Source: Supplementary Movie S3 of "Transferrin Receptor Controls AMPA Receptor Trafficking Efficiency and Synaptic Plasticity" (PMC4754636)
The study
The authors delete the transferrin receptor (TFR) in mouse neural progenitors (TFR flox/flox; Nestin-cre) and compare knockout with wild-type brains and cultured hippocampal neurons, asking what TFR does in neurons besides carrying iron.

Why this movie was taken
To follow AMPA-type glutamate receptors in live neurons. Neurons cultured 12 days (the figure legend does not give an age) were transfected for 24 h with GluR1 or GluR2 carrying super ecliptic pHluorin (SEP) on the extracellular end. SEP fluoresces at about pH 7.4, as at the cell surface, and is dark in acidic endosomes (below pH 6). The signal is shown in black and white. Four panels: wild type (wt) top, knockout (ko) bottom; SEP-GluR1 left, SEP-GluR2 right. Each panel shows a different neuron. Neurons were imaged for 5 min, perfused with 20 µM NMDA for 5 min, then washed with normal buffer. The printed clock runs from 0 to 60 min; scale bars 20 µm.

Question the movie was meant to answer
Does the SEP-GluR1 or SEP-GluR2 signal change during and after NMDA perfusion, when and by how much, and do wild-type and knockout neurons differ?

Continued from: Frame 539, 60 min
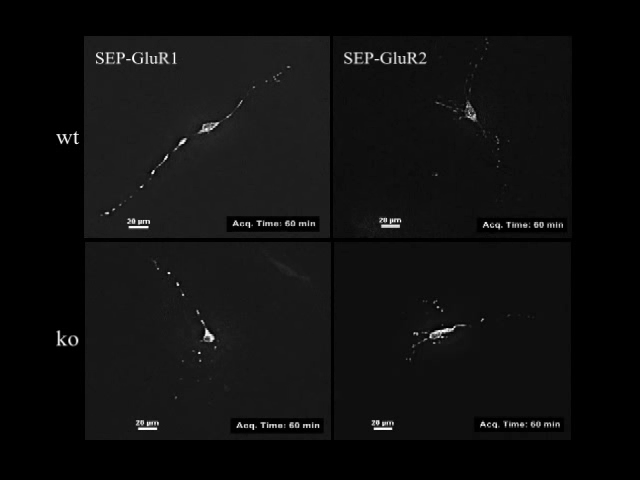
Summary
At rest, neurons balance AMPA receptor insertion and removal, and all four held nearly steady SEP signal through most of minute 5. NMDA receptor activation upset that balance. Wild-type SEP-GluR2 dimmed first, as minute 6 began. SEP-GluR1 followed within half a minute, in step in both genotypes, passing half of baseline at about minute 7; knockout SEP-GluR2 began to fall only at minute 8 and halved at minute 9. Somata and dendrites faded in place, with lowest signal around minutes 11-14, after washout was due. In other work, NMDA-driven calcium entry triggers phosphatase-dependent receptor endocytosis and also acidifies neurons; either would darken SEP, and both probably contributed. Recovery was under way by about minute 17. Half of each soma's eventual recovery was reached at about minute 23 in wild-type SEP-GluR2, 26-28 in knockout SEP-GluR2, 34 in wild-type SEP-GluR1 and 38-39 in knockout SEP-GluR1, which was still creeping up after minute 50. The early return probably includes pH recovery; the slower GluR1 gain better fits added recycling, which in other work runs mainly through TFR-positive endosomes in dendrites (PMC8419334). All four neurons ended near a plateau, so without TFR both signals could still be lost and substantially regained.

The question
Partly answered. The signal falls during NMDA and returns afterwards in every neuron (minutes 4, 8, 32 and 60). At the lowest point the somata keep about 3-4% of baseline in both GluR1 neurons and wild-type SEP-GluR2, and about 17% in knockout SEP-GluR2. By minute 60 they are back to about 70% for GluR1 in both genotypes, 43% for wild-type GluR2 and 86% for knockout GluR2. Dendrites end lower, at about 65% and 51% for wild-type and knockout GluR1, and 28% and 68% for GluR2. Saturation hides some of the knockout GluR1 change, and contrast processing probably exaggerates the loss of faint structures, so these are grey-level fractions, not receptor counts. Knockout GluR2 responds about two minutes later and less deeply (minutes 6-9); knockout GluR1 falls on time but recovers more slowly (minutes 24-55). One neuron per condition, with saturation and drift, cannot establish a genotype difference; replicates are needed.

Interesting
1. Somata and dendrites dim and recover together. This could mean that acidification quenches surface and endoplasmic reticulum receptors without moving them, but in other work NMDA dimmed pHluorin-GluA2 in soma and dendrites in a way that endocytosis inhibitors blocked (PMC4973260). I am moderately confident that both contribute. Simultaneous pH imaging, an NH4Cl pulse to reveal receptors in acidic compartments, brief acid washes to isolate surface signal, and dynamin inhibition in these neurons would separate them.

2. Many puncta return at their original positions, about 60-80% of them in each neuron and far more than chance (minutes 4, 8 and 60). Scaffolds there may survive NMDA and recapture receptors, or the receptors never left. I am confident of the positions, not the mechanism. PSD-95 co-imaging and photobleaching after NMDA could test it.

3. A faint cell beside the knockout SEP-GluR1 neuron also dims to about a third during NMDA, but is nearly back by minute 32, when the brighter neuron is at about 20%. If it expresses a little SEP-GluR1, recovery differs widely between cells of one knockout culture; autofluorescence or focus could also explain it. My confidence is low. Many cells per dish, with an expression marker and a pH indicator, would test it.

